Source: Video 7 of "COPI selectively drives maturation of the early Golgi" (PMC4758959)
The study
The authors use 4D confocal microscopy of living Saccharomyces cerevisiae to follow tagged Golgi proteins in single compartments, with the COPI vesicle coat working or inactivated.

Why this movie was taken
It is a control with COPI working and no drug. It compares Kex2-GFP (green), a transmembrane processing protease, with Sec7-mCherry (red), a peripheral membrane protein used as the late Golgi marker. Blue is scattered light, showing the cells. It is not a continuous film: 26 frame pairs are taken from Video 6 (Z-stacks every 2 s for 5 min at room temperature, deconvolved, bleach corrected, average projected). Each pair shows the same cells at an earlier time (left) and a later time (right), with printed clocks in min:sec (first pair 00:02 and 00:26; last pair 02:50 and 03:14). Top: merged green and red; bottom: red only. Arrowheads mark one structure per pair, chosen because it at first showed Kex2-GFP without Sec7-mCherry and could be followed for at least 30 s. No scale bar is visible.

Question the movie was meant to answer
What kind of compartment are the structures that show green without red, judged by their red signal at the later time?

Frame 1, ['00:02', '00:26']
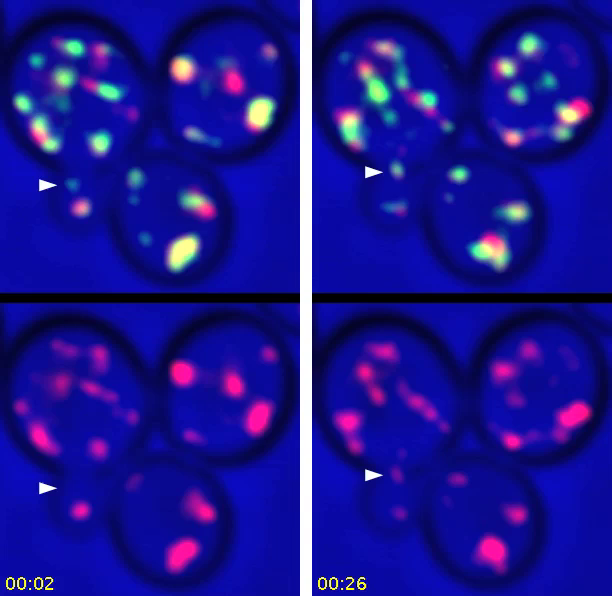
The budding yeast cells here carry a Golgi of separate cisternae scattered through the cytoplasm, so each spot can be followed as an individual compartment. In yeast, other work shows that a cisterna matures: early resident proteins leave and late ones arrive, with COPI vesicles recycling some residents to younger cisternae. Kex2 is a membrane-spanning protease that must travel in membrane, whereas Sec7, an activator of Arf GTPases, binds from the cytosol as a cisterna becomes late Golgi. Kex2 also cycles through endosomes, so a compartment with Kex2 but no Sec7 could be a cisterna that has not yet recruited Sec7, one that has already lost it, or an endosome. Later gain of Sec7 would favour the first.

With COPI working, the cells hold compartments at mixed stages: some carry both proteins, others are richer in one, and some have the two signals side by side. In the small bud, the marked compartment starts with weak Kex2 and no detectable Sec7. Twenty-four seconds later, near the bud neck, it has about twice the Kex2 and faint Sec7, as expected if it is maturing into late Golgi. A neighbour in the bud has meanwhile lost much of its Sec7. In the continuous recording from which these pairs were cut, Sec7 appears from about 00:20 while the two compartments stay apart, so fusion is not needed to explain the gain.

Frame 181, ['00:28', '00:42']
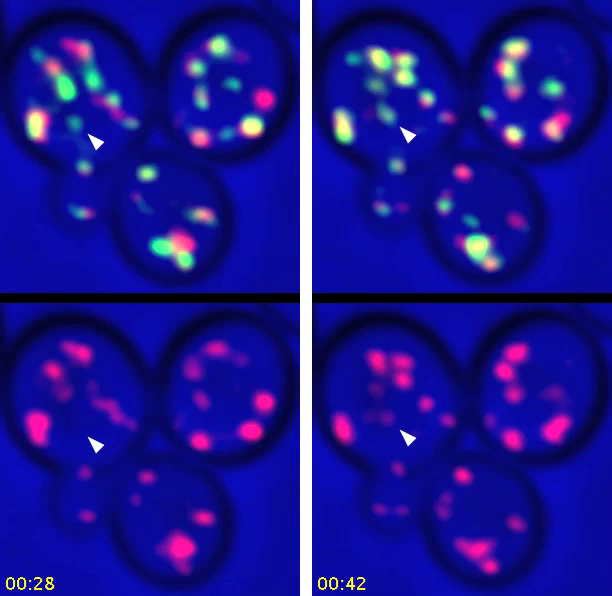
Two more Kex2 compartments in the large mother cell start to take on late-Golgi character. The first, near the cortex facing the other cells, has Kex2 alone at 00:14 and both proteins at 00:34. A string of Sec7-bearing membrane touches it in between, but the study's edited recording, which isolates this one structure, shows Sec7 building up on it from 00:20. Deeper in the cell, the next marked compartment has weak Kex2 and no detectable Sec7 at 00:28. Its Kex2 peaks at 00:30–00:36 and is only slightly above its start by 00:42, when faint Sec7 has appeared. Fourteen seconds is enough for Sec7 to begin binding from the cytosol. Other work shows that Arf1 and Rab GTPases on the membrane recruit Sec7, and since Sec7 activates Arf1, recruitment reinforces itself. Kex2 must arrive in membrane, probably in vesicles recycled from older cisternae.

The compartment marked earlier near the bud neck still holds both proteins at 00:42, which makes a passing overlap there less likely. In the lower cell, an unmarked cisterna facing the mother goes further: rich in Kex2 at 00:28, it carries mostly Sec7 by 00:42. It stays in place throughout, so Kex2 is leaving while Sec7 is still building up.

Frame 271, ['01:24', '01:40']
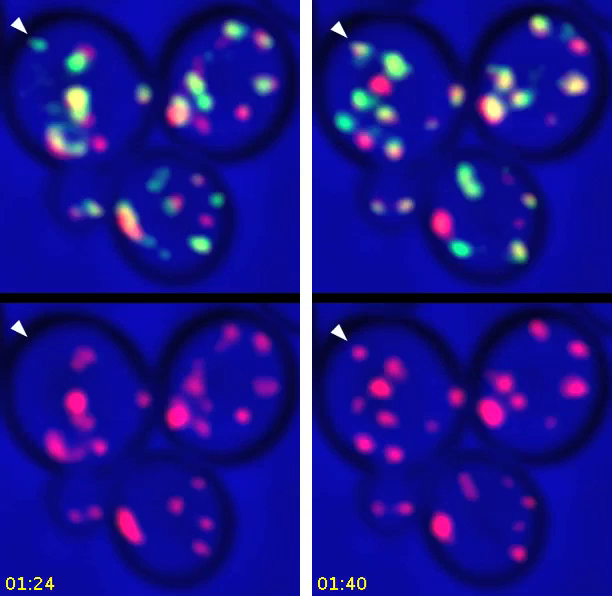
A third Kex2 compartment in the mother recruits Sec7, and this is the cleanest case so far. Lying alone under the cortex of the large mother cell, it carries Kex2 and no detectable Sec7 at 01:24. By 01:40 it holds distinct Sec7, while its Kex2 is little changed. In the continuous recording it stays isolated and Sec7 appears within a few seconds at about 01:32, so Sec7 binding from the cytosol explains the gain better than overlap or fusion.

The lower cell appears to show the whole sequence across several cisternae. Facing the mother, a Kex2 compartment brightens and a cisterna carrying both proteins moves up against it, so the faint Sec7 there belongs to two touching cisternae. Two others near its far edge gain Sec7. A large cisterna that held both proteins keeps its Sec7 but loses nearly all its Kex2, while a compartment beside it becomes rich in Kex2 without Sec7. That pairing suggests Kex2 is recycled from older to younger cisternae. The frames resolve no carriers, but other work assigns recycling of late-Golgi residents to the clathrin adaptors AP-1 and Ent5 rather than COPI (PMC12458367).

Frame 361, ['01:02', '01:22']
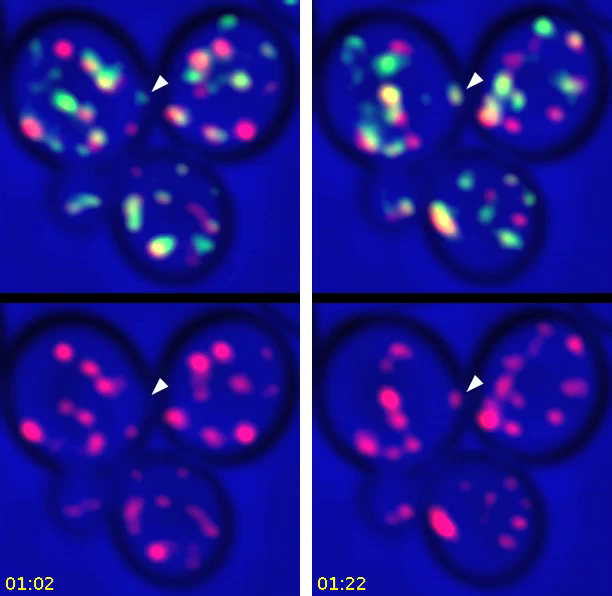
A fourth Kex2 compartment, beneath the large mother cell's cortex facing its neighbour, begins to acquire late-Golgi identity: it has weak Kex2 and no detectable Sec7 at 01:02, then about twice the Kex2 and modest Sec7 at 01:22. A Sec7-only spot lies apart from it at 01:02. In the continuous recording that spot fades away by about 01:08 without reaching the marked compartment, which shows no clear Sec7 until about 01:16. The old spot therefore appears to have shed its Sec7, and the marked cisterna recruited its own. What appears to be the same compartment stays in place with both proteins at 01:24 and has stronger Sec7 by 01:40, so Sec7 goes on accumulating after it first binds.

This pair also hints at the third compartment's history. Faint Kex2 without Sec7 is near its site at 01:02, partly as spread-out membrane, and is more compact by 01:22, so Kex2 gathers there before any Sec7 is detectable.

In the lower cell, the cisterna later left with Sec7 alone was the Kex2-rich one with weak Sec7 at 01:02. A second cisterna carrying both proteins moves up against it at about 01:20, so some of its Sec7 may come from that contact.

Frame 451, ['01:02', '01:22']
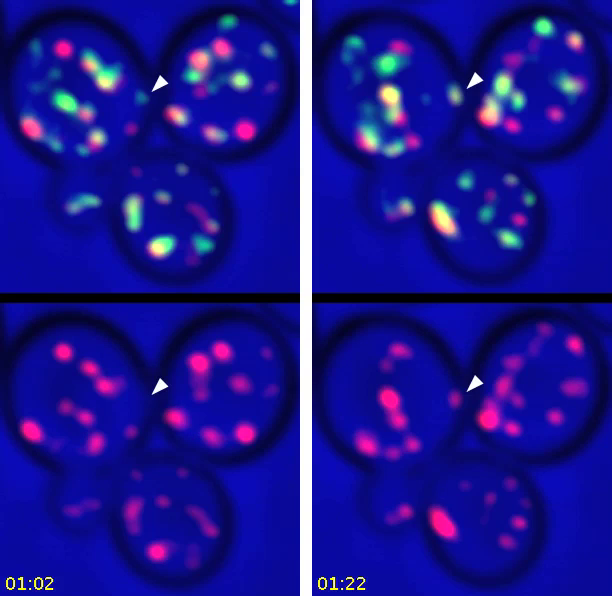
The system has not advanced: this is the same pair of moments, 01:02 and 01:22, so the fourth compartment's gain of Kex2 and modest Sec7 counts once and is not a second observation.

Unmarked cisternae in the lower cell offer further support within this interval. Near the cortex farthest from the other cells, a Kex2-rich compartment has only faint Sec7 beside it at 01:02. By 01:22 a compartment at nearly the same site carries Kex2 with clear, coincident Sec7. In the continuous recording the faint Sec7 neighbour fades by about 01:06, before most of this Sec7 arrives, so recruitment from the cytosol is the likelier source, although a small compartment with both proteins also joins it near 01:20. At that cell's side, a barely visible Kex2 spot is brighter by 01:22 with only a trace of Sec7, and it stays in place throughout, so Kex2 arrives there ahead of most of the Sec7.

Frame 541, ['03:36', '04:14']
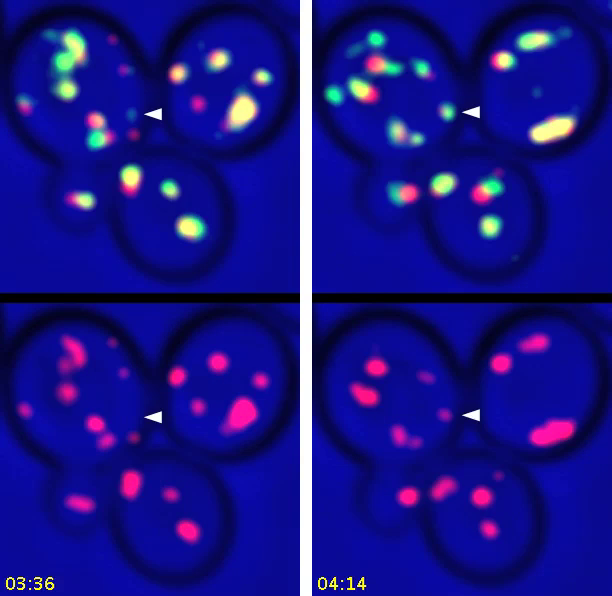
Kex2-positive, Sec7-negative compartments in the mother cell keep becoming late Golgi. One beneath its upper cortex gained Kex2 and clear Sec7 between 02:14 and 02:38. The compartment now marked, near the cortex facing the other cells, has faint Kex2 and no detectable Sec7 at 03:36, then much stronger Kex2 and modest Sec7 at 04:14. A faint Sec7-only spot lies against it from about 03:46 to 03:56, but by 03:58 that spot is gone and the marked compartment still shows Kex2 without Sec7. Its own Sec7 appears from about 04:00, so recruitment explains the gain better than that overlap.

The lower cell shows the next step. A Kex2-rich cisterna with weak Sec7 at 03:36, followed at a nearly fixed place, becomes Sec7-dominated by 04:14, beside a Kex2-rich compartment with little Sec7. Kex2 left as Sec7 accumulated, perhaps into that neighbour. In the cell beside the mother, a Sec7-only spot dims and disappears, as expected if a terminal cisterna sheds Sec7.

That cell now holds fewer, larger dual-labelled compartments than at 01:22; fusion or clustering could explain this.

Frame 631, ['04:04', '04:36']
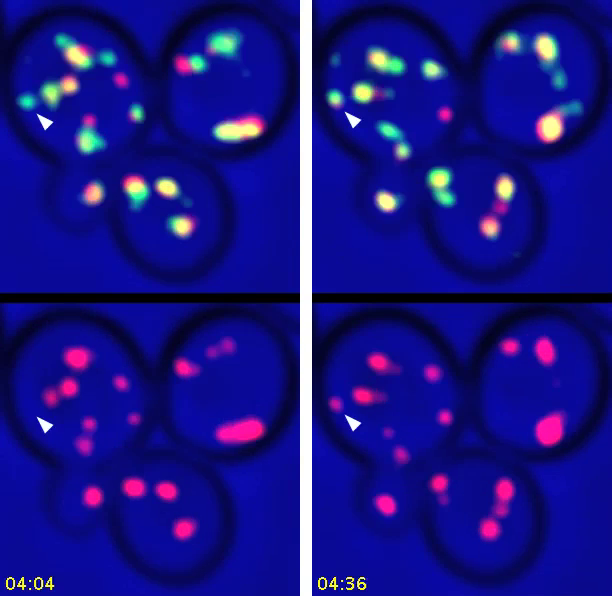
A Kex2 compartment at the mother cell's far cortex begins to recruit Sec7. It carries clear Kex2 and no detectable Sec7 at 04:04, then modest Sec7 at 04:36. It is still Sec7-negative at 04:14, and the continuous recording first shows Sec7 there at about 04:24. However, Sec7 lay beside faint Kex2 at this site at 03:36, so an older cisterna may have shed its Sec7 here first.

The previously marked compartment finishes the sequence: faint Kex2 at 03:36, strong Kex2 with modest Sec7 at 04:04 and 04:14, then Sec7 with almost no Kex2 at 04:36. It can be followed at a steady position with Kex2 declining through about 04:30, so this is one cisterna maturing within about a minute rather than replacement by another.

In the lower cell, the cisterna that became Sec7-dominated at 04:14 carried both proteins at 04:04, with only a faint Kex2 spot alongside. That neighbour's rapid Kex2 gain supports transfer between cisternae, though no carriers are resolved.

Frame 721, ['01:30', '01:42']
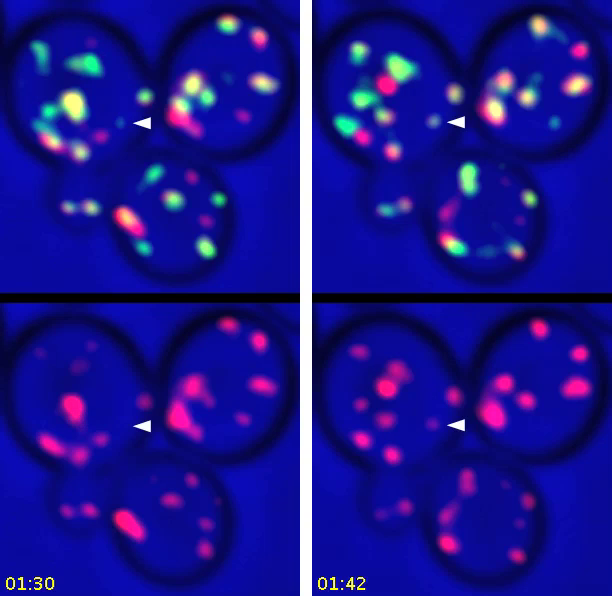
The pairs now step back to 01:30, when a very young compartment in the mother cell begins to take on late-Golgi character. Just inside the cortex facing the neighbour, it has barely detectable Kex2 and no visible Sec7, then more Kex2 and faint Sec7 at 01:42. In the continuous recording its Kex2 is first detectable at 01:30 and its Sec7 at about 01:34, so the two start to arrive almost together. A weak Sec7 spot deeper in the cell drifts closer but fades away by about 01:40 while still separate, so overlap does not explain the gain.

Steadier compartments make a stronger case. The fourth compartment has Kex2 with weak Sec7 at 01:30 and clearly more Sec7 at 01:42, supporting continued recruitment after first binding. In the lower cell, the side compartment that had only a trace of Sec7 at 01:22 now gains it distinctly while staying in place.

That cell's far-cortex cisterna loses much of its Kex2 but keeps Sec7. Faint Kex2-bearing membrane appears alongside, possibly departing material, though its direction is unresolved. Kex2 loss thus appears possible within twelve seconds.

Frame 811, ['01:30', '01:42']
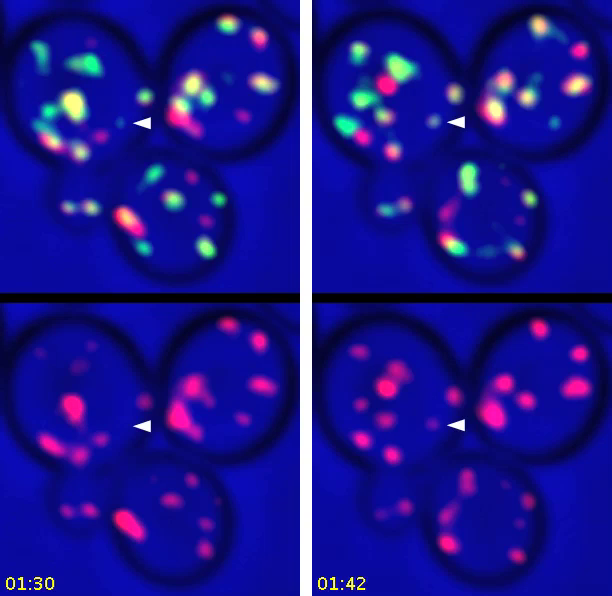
The system has not advanced: this is the same pair of moments, 01:30 and 01:42, so the marked compartment's gain of Kex2 and faint Sec7 counts once.

Unmarked cisternae show that maturation is not synchronised. In the mother cell, a large Kex2 compartment with only faint Sec7 gains clearly more Sec7 while staying in place. In the neighbouring cell, a Kex2-rich compartment with little Sec7 becomes distinctly dual-labelled, whereas one beneath the upper cortex loses Kex2, retains Sec7 and has faint Kex2-bearing membrane alongside. Younger cisternae thus appear to be recruiting Sec7 from the cytosol while older ones export Kex2.

The lower cell supplies a caution. Its elongated Kex2 compartment at 01:42 appears to have gained Sec7, but in the continuous recording a cisterna already carrying both proteins moves up against a Kex2-only one by 01:34, and two lobes remain visible at 01:36. Contact between cisternae of different age can therefore look like recruitment when only the end points are seen.

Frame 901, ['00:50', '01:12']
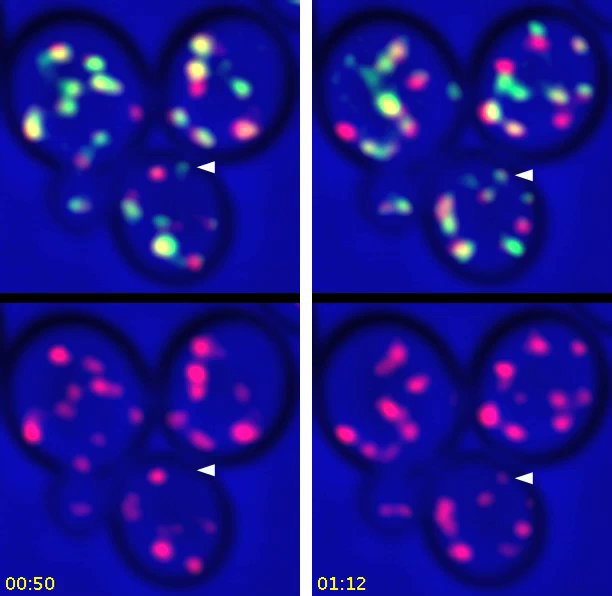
In the bud, a marked Kex2 compartment gains faint Sec7 between 02:06 and 02:18, although its Kex2 does not rise. In the next pair, a faint Kex2 compartment in the lower cell, beneath the cortex facing the upper cells, starts to become late Golgi: it has no detectable Sec7 at 00:50, then slightly more Kex2 and faint Sec7 at 01:12. A bright Sec7-only spot beside it reaches toward it at about 00:54 but then fades in its own place by about 01:02, as expected of an old cisterna releasing Sec7, so merger is unlikely. The marked cisterna stays put and holds only weak Sec7 at 01:30, so its Kex2 left within about 18 seconds.

The 01:12 moment also sharpens earlier cases. The fourth compartment still has Kex2 with virtually no Sec7, and the Sec7-only spot is no longer close by, so Sec7 binding from the cytosol during the next ten seconds is likelier than merger. The far-cortex cisterna is Kex2-rich with faint Sec7, strengthening its apparent passage to Sec7-dominated by 01:42.

In the mother cell, a dual-labelled cisterna near the far cortex loses Kex2 but keeps Sec7, consistent with export of Kex2 from an older cisterna.

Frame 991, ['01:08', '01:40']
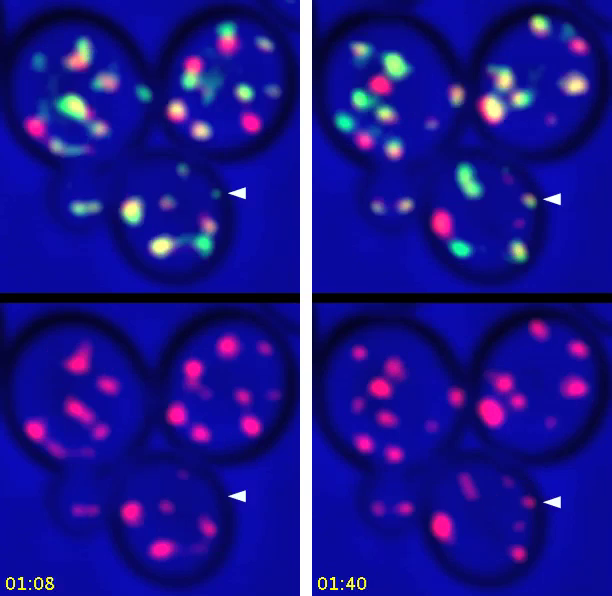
A faint Kex2 compartment at the lower cell's side cortex becomes early late Golgi: no detectable Sec7 at 01:08, then more Kex2 and distinct Sec7 at 01:40. It is very probably the side compartment noted earlier, so this confirms that case rather than adding another. With the intermediate pairs, it shows Kex2 by 01:02, only a trace of Sec7 at 01:12 and 01:22, and clear Sec7 by 01:40, so Sec7 builds up over roughly half a minute after Kex2 arrives.

The nearest Sec7-bearing cisterna probably did not supply that Sec7 by merging. It appears to stay separate, losing Kex2 by 01:12 and fading to weak Sec7 by 01:40, as expected of an old cisterna releasing Sec7 to the cytosol.

At the far cortex, faint Kex2-bearing membrane links a dual-labelled cisterna to a Kex2-rich one at 01:08 and is gone by 01:12. It could be a passing tubule or carriers delivering Kex2 to the younger cisterna, but direction is unresolved and projection could create the link.

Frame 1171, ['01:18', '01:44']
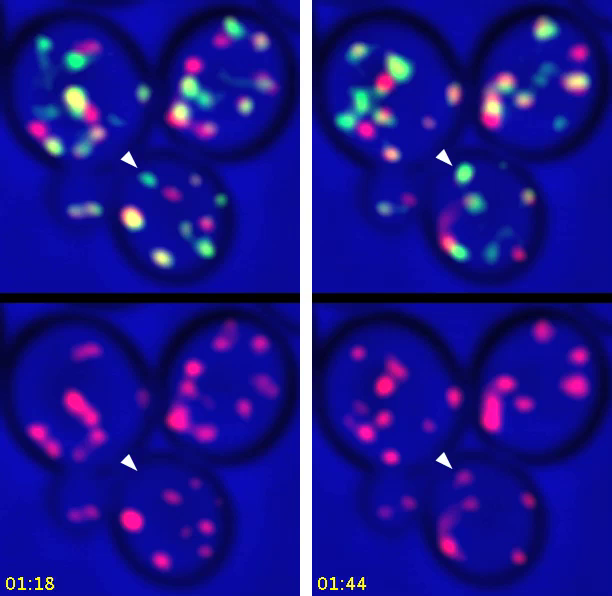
A further marked Kex2 compartment becomes early late Golgi. Under the lower cell's cortex facing the mother, it has weak Kex2 and no detectable Sec7 at 01:18, then much more Kex2 and modest Sec7 at 01:44. A Sec7-bearing neighbour lies close by at 01:18. In the continuous recording this site comes to hold both proteins, and that cisterna touches the marked one from about 01:34 but is separate again by 01:44, so they did not merge. The elongated Kex2 compartment noted at 01:42 was therefore two touching cisternae.

The fourth compartment already has faint Sec7 at 01:18, placing its first detectable recruitment between 01:12 and 01:18, with no Sec7-bearing cisterna nearby; its Sec7 is strong by 01:44.

Kex2 exit looks faster. The far-cortex cisterna carries both proteins at 01:40 but mostly Sec7 at 01:44, with faint Kex2-bearing membrane nearby, suggesting export within seconds. The adjacent Sec7-dominated cisterna stretches into a weaker arc, perhaps fragmenting, though movement during the Z-stack could smear it.

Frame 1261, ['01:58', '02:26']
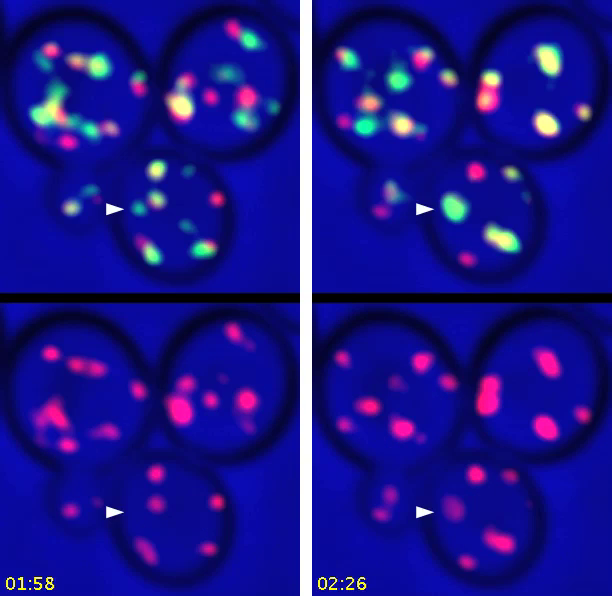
Two more Kex2 compartments in the lower cell start becoming late Golgi. One at the cortex beside the large Sec7-dominated cisterna has Kex2 alone at 01:30 and Kex2 with modest Sec7 at 01:48; the older cisterna touches it at 01:42 but is separate again by 01:48. The next, under the cortex facing the small bud, has faint Kex2 and no detectable Sec7 at 01:58, then abundant Kex2 and weak Sec7 at 02:26. A dual-labelled cisterna beside it is no longer there, but in the continuous recording that cisterna loses its Kex2, moves away by about 02:12 and does not fuse with the marked one. Kex2 passing from it to its younger neighbour is plausible.

The compartment marked earlier, facing the mother, gives a fuller history at a nearly fixed position: Kex2 alone at 01:18, modest Sec7 at 01:44, both strongly at 01:58 and Sec7 almost alone at 02:26, about 68 seconds in all. A Sec7-only cisterna comes into contact with it after 02:12, so its late Sec7 may not all be its own. The side-cortex compartment is also Sec7-dominated at 01:58, and its Sec7 is nearly gone by 02:26, as expected of a terminal cisterna.

Meanwhile a faint upper-cortex Kex2 compartment, apparently present since 01:44, gains Sec7. Kex2 thus rises in young compartments while older ones lose it, consistent with recycling, though no carriers are resolved.

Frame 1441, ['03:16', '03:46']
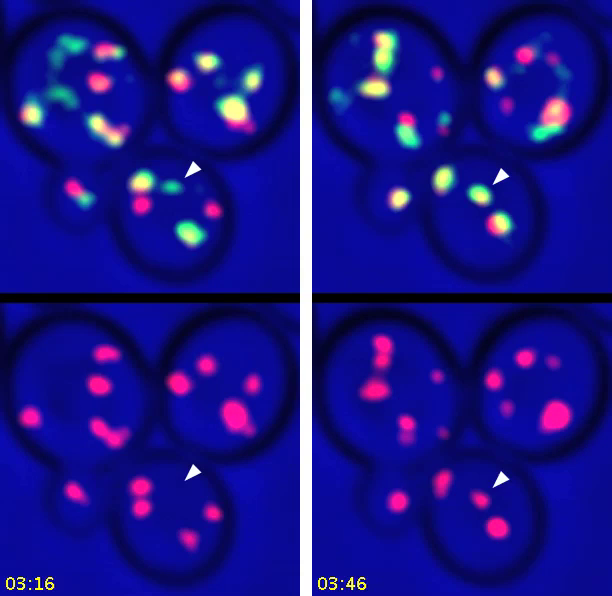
Two marked compartments beneath the lower cell's cortex facing the upper cells become late Golgi. The first, the upper-cortex compartment already noted, goes from Kex2 alone at 01:56 to both proteins at 02:28, with its Sec7 first clear near 02:12. The second has faint Kex2 and no detectable Sec7 at 03:16, then much more Kex2 and distinct Sec7 at 03:46. The nearest dual-labelled cisterna touches it only briefly and stays separate, and Sec7 rises after about 03:30, so recruitment from the cytosol explains the gain.

The same cell renews its late Golgi. One Sec7-only structure at the side dims away in place by about 03:28, as expected if a terminal cisterna releases Sec7. The other does not dissolve separately but moves up against the dual-labelled cisterna above it at about 03:24. A Kex2-rich cisterna deeper in the cell gains Sec7 meanwhile.

In the cell beside the mother, the largest dual-labelled cisterna loses much of its Kex2 but keeps Sec7, and a Kex2-rich compartment now adjoins it. This again suggests transfer to younger membrane, though carriers are unresolved. In the bud, adjoining Sec7 and Kex2 compartments become one dual-labelled body by about 03:42; the Kex2 part already carried some Sec7, so recruitment and then fusion or close overlap could both contribute.

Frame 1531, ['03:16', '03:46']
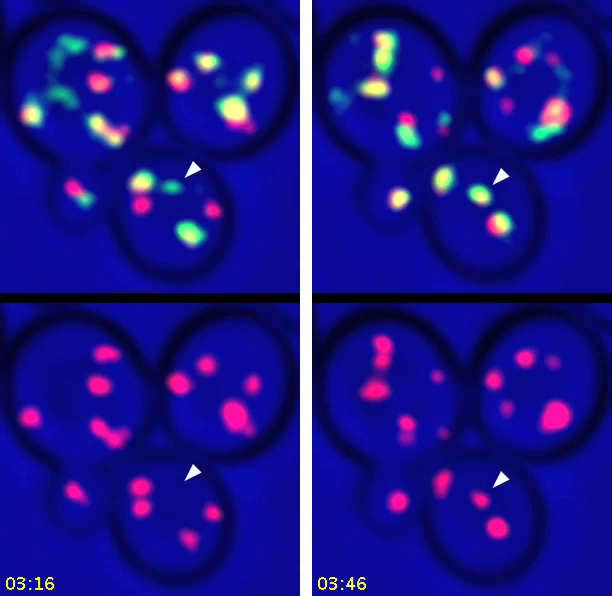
The system has not advanced: this is the same pair of moments, 03:16 and 03:46, so the marked compartment's gain of Kex2 and distinct Sec7 counts once.

Unmarked compartments in the mother cell add support for maturation. At 03:16, two stretches of faint, spread-out Kex2 membrane carry no detectable Sec7; by 03:46, compact cisternae with both proteins lie close to those places. In the continuous recording the spread-out membrane gathers into compact Kex2 compartments by about 03:24, and faint Sec7 appears on the upper and lower ones before any Sec7-bearing cisterna reaches them. From about 03:28 an older Sec7-only cisterna moves in against them and is lost from view, so part of the later Sec7 may come from fusion or overlap.

At that cell's far cortex, a dual-labelled cisterna first loses its Kex2, then its Sec7, and gives way to faint Kex2 without Sec7. The Kex2 compartment that later gains Sec7 by 04:36 is probably this new one, so a young cisterna seems to have replaced the older one, and its Sec7-negative stage lasted about half a minute.

